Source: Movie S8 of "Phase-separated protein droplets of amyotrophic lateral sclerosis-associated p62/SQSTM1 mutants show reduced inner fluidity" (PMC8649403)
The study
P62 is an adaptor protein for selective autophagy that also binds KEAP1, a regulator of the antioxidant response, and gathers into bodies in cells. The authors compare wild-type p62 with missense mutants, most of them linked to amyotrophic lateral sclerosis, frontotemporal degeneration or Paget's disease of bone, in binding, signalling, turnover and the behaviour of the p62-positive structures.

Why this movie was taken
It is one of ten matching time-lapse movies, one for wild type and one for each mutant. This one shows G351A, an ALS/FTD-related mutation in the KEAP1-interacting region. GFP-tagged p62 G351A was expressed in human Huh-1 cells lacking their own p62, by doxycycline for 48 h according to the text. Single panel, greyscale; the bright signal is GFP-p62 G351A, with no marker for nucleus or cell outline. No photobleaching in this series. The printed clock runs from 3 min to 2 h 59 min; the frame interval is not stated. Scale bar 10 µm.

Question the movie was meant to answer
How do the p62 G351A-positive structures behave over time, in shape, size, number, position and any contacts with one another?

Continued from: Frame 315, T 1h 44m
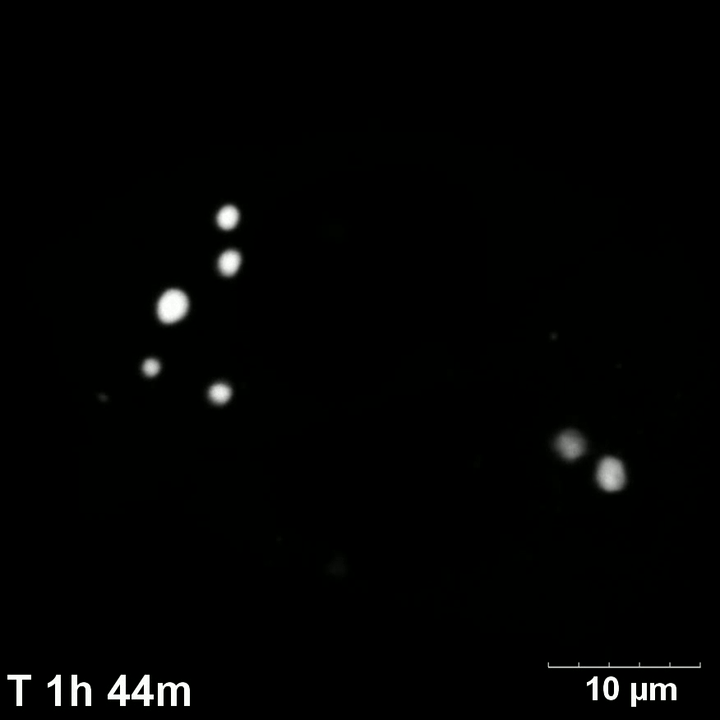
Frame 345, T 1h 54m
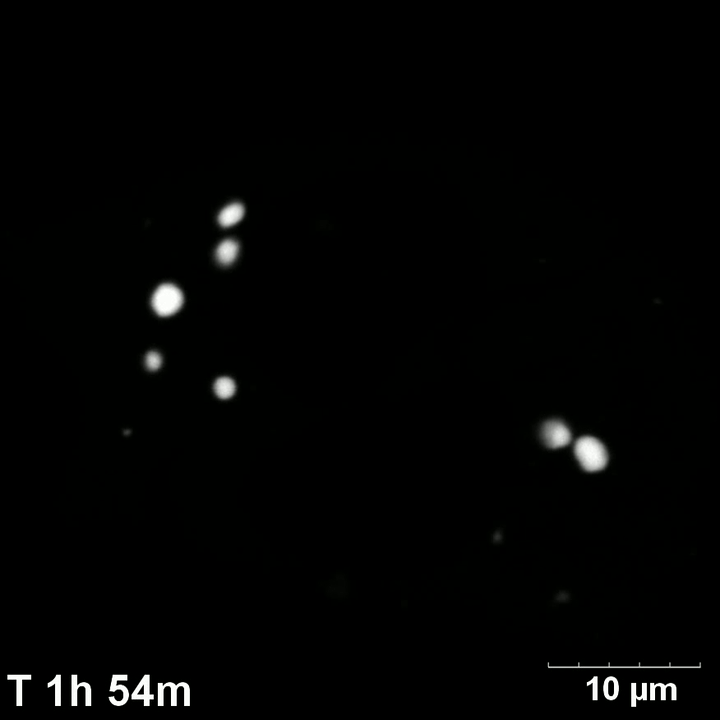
Each cell brings one pair of G351A bodies closer together, but none visibly fuse. In the second cell's pair, the centres close from about 3.4 to 2.6 µm by 1 h 52 min, then hold near there with the edges nearly touching. Both members also move 1–2 µm in roughly the same direction, so shared movement carries them while local forces narrow the gap. The less sharp one brightens by 1 h 47 min and dims again by 1 h 52 min, so the bodies may not lie at the same depth.

In the first cell, the uppermost body gradually stretches obliquely to about 2.0 by 1.3 µm and ends about 2.5 µm from its neighbour, which is not similarly stretched; local squeezing or pulling is likely. The largest body becomes pointed until about 1 h 49 min, then ends almost round, so it still relaxes nearly an hour after its near-pinch and has not obviously hardened.

The speck outside the row, if the same one, lingers 3–4 µm from the smallest body, then shifts away by about 2 µm after 1 h 51 min. Two faint specks appear near the distant pair, probably entering focus, though new condensation is possible.

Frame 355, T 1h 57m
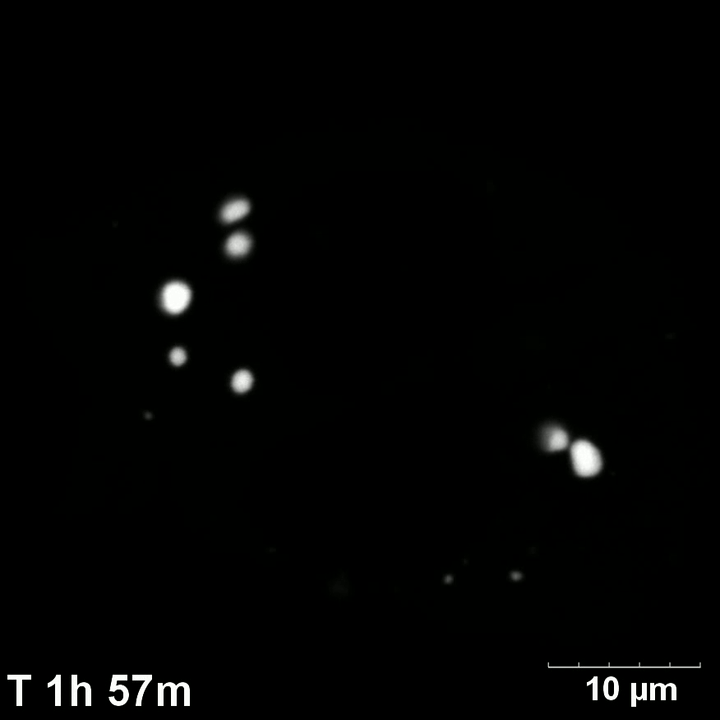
The first cell draws much of its perinuclear row toward the nucleus without fusing, splitting or losing any body. The movement is graded: about 0.4–0.9 µm for the upper three bodies, 1.2 µm for the lowest and 1.6 µm for the smallest. The smallest glides steadily, but the lowest takes most of its trip in one step at 1 h 55 min. A uniform drift of the whole cell cannot produce such unequal shifts, so local cytoplasmic flow or contraction plus intermittent motor pulls is likelier. The second cell's pair moves only about 0.3–0.4 µm and in a different direction, so the field as a whole is not sliding.

The centres of that pair now lie about 2.4 µm apart, nearly touching but still distinct. The dimmer member stays sharp and bright only beside its partner, so it is probably tilted or extended in depth. The uppermost body of the row remains oval while it and its neighbour dim slightly together, suggesting a shared depth shift.

Beyond the distant pair, the two specks hold fairly steady, then reappear micrometres away after 1 h 56 min, too abruptly to track; rapid transport or changing focus could explain this.

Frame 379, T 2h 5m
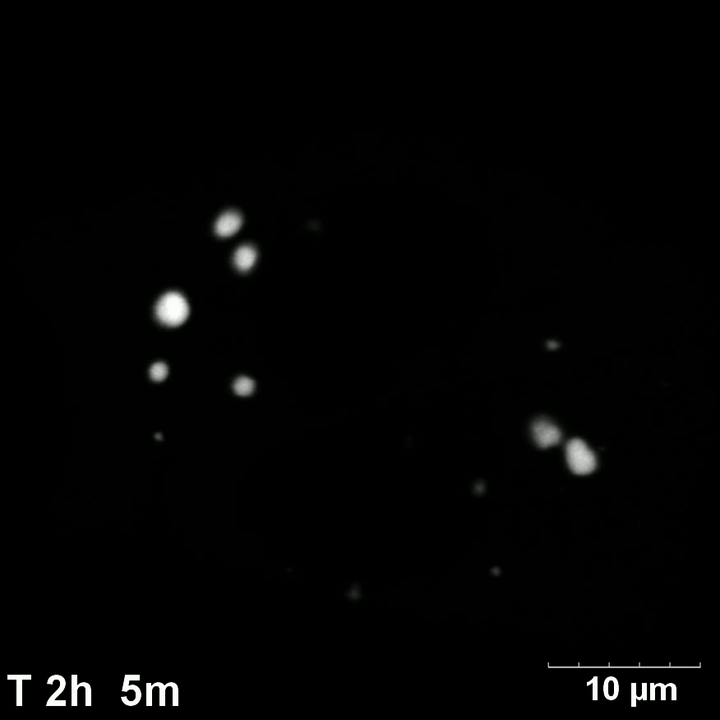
The two cells keep all seven larger G351A bodies separate while more small specks come into view in the second cell, around its pair. That pair stays about 2.3 µm apart, edges nearly touching, until about 2 h 2 min, with the larger member tapering toward its partner. Both then dim and part to about 2.8 µm, one blurred and mottled, so they probably shift in depth. Another close approach without fusion suggests weak contact, a depth offset or something between them.

In the first cell the row's inward drift is not sustained: the smallest body moves about 1.6 µm outward and along the row, while the upper three shift only 0.8–1.0 µm along it. The lowest body flicks more than a micrometre outward at 1 h 58 min and returns within half a minute. The largest becomes nearly round, still soft enough to relax.

The speck outside the row, if the same one, jumps over 4 µm away by 2 h 0 min, then returns in smaller steps, as motor transport would allow. One speck near the distant pair lingers within about a micrometre from 2 h 1 min, perhaps tethered. The newly visible specks could have entered focus or newly condensed.

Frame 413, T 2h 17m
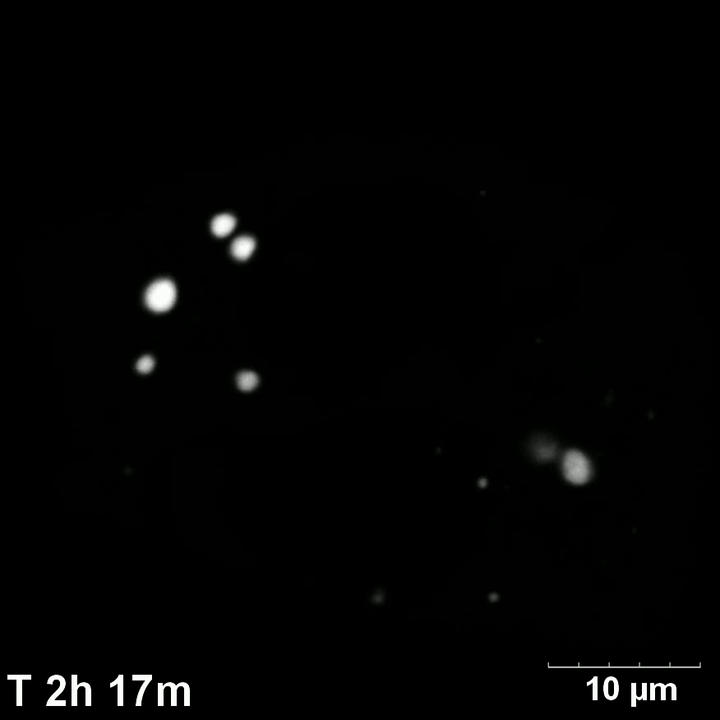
The first cell draws its two uppermost G351A bodies to their closest approach so far without fusing them. Their centres first part from about 2.5 to 3.0 µm by 2 h 9 min, then close to about 1.9 µm by 2 h 17 min, leaving a narrow dark gap. Both become brighter, more sharply bounded and rounder by 2 h 13 min, so they probably enter focus together. Being at similar depth makes contact more likely, but merger remains untested.

The lowest body swings nearly 2 µm inward by 2 h 9 min, elongates, then largely returns and rounds as its neighbours shift less, consistent with a transient pull or push.

In the second cell's pair, the less sharp member fades progressively into a broad blur. Loss of focus is likelier than degradation; recovery would settle it.

The speck outside the row, if the same one, travels over 6 µm away by 2 h 15 min in uneven steps, as intermittent motor transport would allow.

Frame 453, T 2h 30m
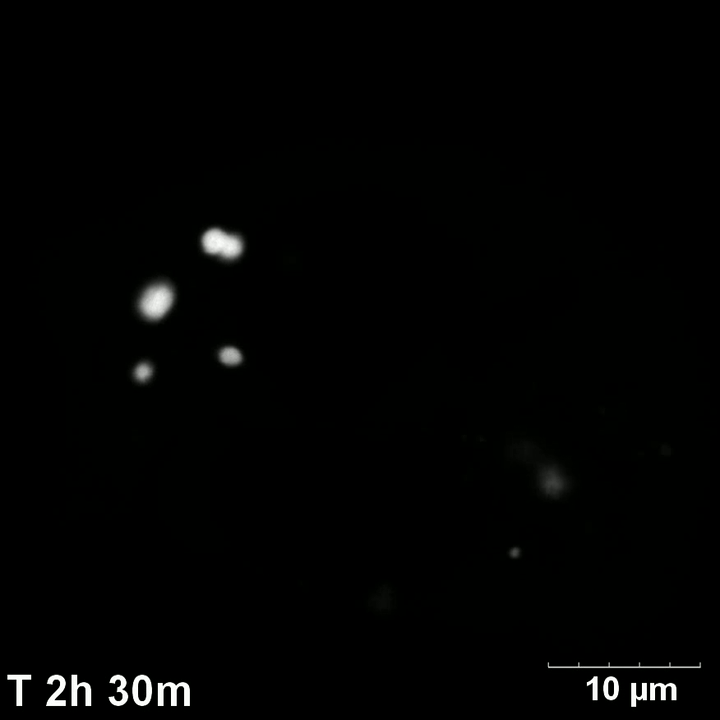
The first cell brings its two uppermost G351A bodies into contact, and they now look partly fused. They stay about 2 µm apart, centre to centre, with a dark gap until about 2 h 25 min, almost touch at 2 h 26 to 2 h 27 min and share a narrow waist by 2 h 28 min. At 2 h 30 min they form a broad-necked peanut about 2.8 µm long, with centres only 1.2 µm apart. Filling of the neck over minutes fits two viscous droplets coalescing, but the pair also turns as it closes and one round outline is still visible, so overlap in depth remains possible. Rounding into a single body would confirm fusion; separation would argue against it.

In the second cell's pair, both members now fade and blur together, which makes a shared depth shift likelier than degradation, though neither has recovered. The first cell's lowest body moves about 2 µm toward the upper row, with about half of that after 2 h 28 min, while the largest shifts only about half a micrometre and becomes more oval.

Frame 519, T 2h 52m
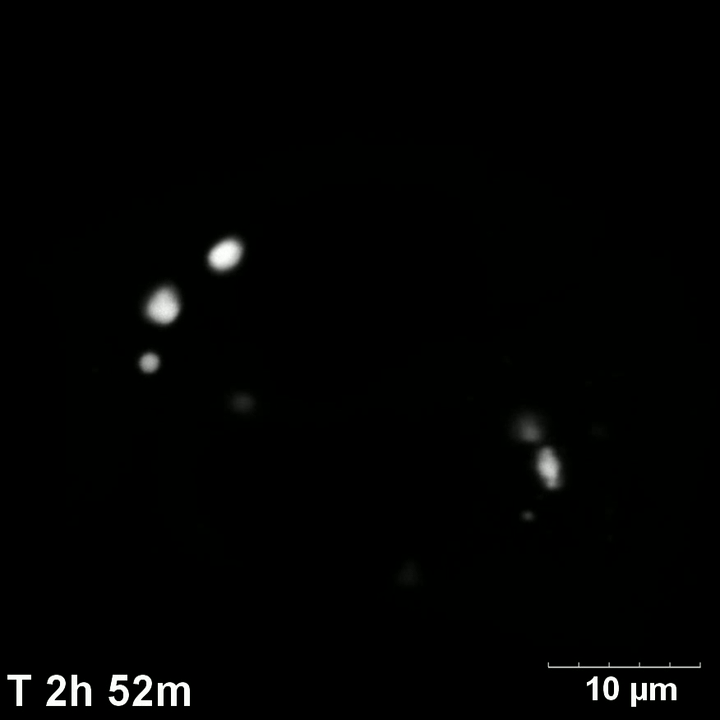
The first cell completes the fusion of its two uppermost G351A bodies, leaving four larger ones there and two in the second cell. The peanut fills to a short capsule with only a slight notch by 2 h 34 min, and becomes a smooth oval of about 2.4 by 1.9 µm by 2 h 37 min, roughly the pooled volume of the two. It stays single for 15 min, so overlap in depth is now unlikely. Yet after nearing round at 2 h 45 min it lengthens again, and the largest body goes from nearly round to a blunt teardrop: surface tension rounds these viscous bodies while local forces keep deforming them.

The second cell's pair brightens by 2 h 37 min, supporting lost focus over degradation. Still nearly 3 µm apart and unfused, its brighter member ends narrow and knobbly, perhaps squeezed or joined by a small body.

The first cell's lowest body moves about 2.3 µm away from the upper row between 2 h 34 and 2 h 37 min, then swings over 2 µm outward and, by 2 h 50 min, back and farther in beneath the nucleus, probably by motor or organelle forces. It almost disappears by 2 h 52 min; given its past recoveries, a depth shift is likelier than autophagic loss.

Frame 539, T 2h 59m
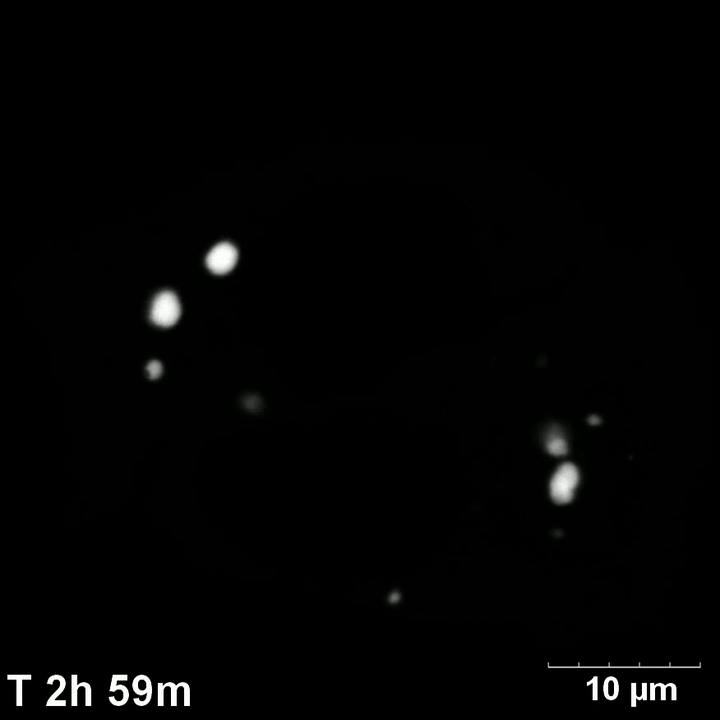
The two cells end the film with their six larger G351A bodies intact and still deformable. In the first cell, the uppermost merger product relaxes from oval to nearly round, and the largest loses its teardrop point by about 2 h 55 min but stays oval. Surface tension is still reshaping both, with no visible loss of deformability over three hours. The smallest row body gains a notch by 2 h 58 min, possibly an organelle indenting it.

In the second cell, the pair and a nearby speck drift about 1.4–2.3 µm in roughly the same direction while the row barely moves, probably with local cytoplasm. The brighter member's knobbly end smooths, then it tilts the other way and fills out into a notched oval. Its partner sharpens only beside it, probably extending in depth; they nearly touch without fusing.

The first cell's lowest body flickers but persists, again arguing against degradation. Two small bodies sharpen, more likely by entering focus than by condensing. Overall, occasional fusion lowers the count of large bodies, and autophagic loss is never clearly seen.

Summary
P62 condenses into bodies through PB1 polymerisation and ubiquitin binding, as known from other work. Here, G351A p62 without wild-type p62 is already concentrated into about a dozen compact bodies at 3 min, shared between two neighbouring cells whose nuclei show as areas free of the faint cytosolic signal. One cell holds a perinuclear row, the other the distant cluster. Between about 20 and 32 min, small bodies appear to sink into the second cell's two large ones. From about 32 to 44 min, two bodies of the first cell's row become one, and the product stays single. At 1 h 5 min this largest body stretches into a rod, narrows to a dumbbell by 1 h 8 min without splitting, and is nearly round again by 1 h 18 min. The seven larger bodies then deform and drift until the first cell's two uppermost touch at about 2 h 27 min and fuse by 2 h 37 min, leaving six. The second cell's pair approaches repeatedly but never merges. Together this fits viscous, liquid-like droplets: surface tension rounds them while local forces, probably from organelles or motors, distort them. Fading usually reverses, so movement in depth explains it better than autophagic loss.

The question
The movie answers this partly. G351A bodies are mostly round or oval and change shape reversibly (1 h 5 min to 1 h 18 min). They occasionally fuse into larger ones (32–44 min; 2 h 26 min to 2 h 37 min), so size rises and the count of larger bodies falls from seven at 50 min to six at 2 h 59 min. Large bodies mostly drift slowly, the lowest swings by micrometres, and specks appear to jump farther. A faint small body, probably the same throughout, creeps about 12 µm across the first nucleus, out of focus, between about 40 min and 2 h 35 min. Contact or near-contact does not ensure fusion, as the second cell's pair shows at 1 h 57 min and 2 h 59 min. Small-body counts and degradation stay uncertain because bodies leave focus. The matching wild-type movie also shows round bodies fusing into fewer, larger ones, so these behaviours are not peculiar to G351A, but one field of each cannot show whether the mutation changes their rate. Shape relaxation does not measure exchange inside a body; in Huh-1 cells wild-type bodies recover from bleaching in about 9 min and are called gels (PMC7782522).

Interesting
First, the largest body nearly pinches in two and recovers while its neighbours stay unstretched. This could mean squeezing between organelles or opposing motor pulls. I am fairly sure of the deformation, unsure of the cause. Imaging ER, mitochondria and microtubules in 3D, with brief nocodazole or latrunculin, would test it; relaxation times could be compared with wild type.

Second, the second cell's pair stays within about 2–4 µm for over two hours without fusing, although bodies in the first cell merge. A membrane, a depth offset, a different surface composition or a difference between the two cells might separate them. Confidence is moderate, as depth is unresolved. Fast z-stacks with membrane, LC3 and ubiquitin markers would help.

Third, the first cell's lowest body repeatedly swings about 2 µm and back, sometimes within a minute, while its neighbours move less, suggesting a tether or intermittent motor pulling. The movement is clear, the mechanism a guess. Tracking it in 3D with labelled microtubules and late endosomes, then depolymerising microtubules, would test this.

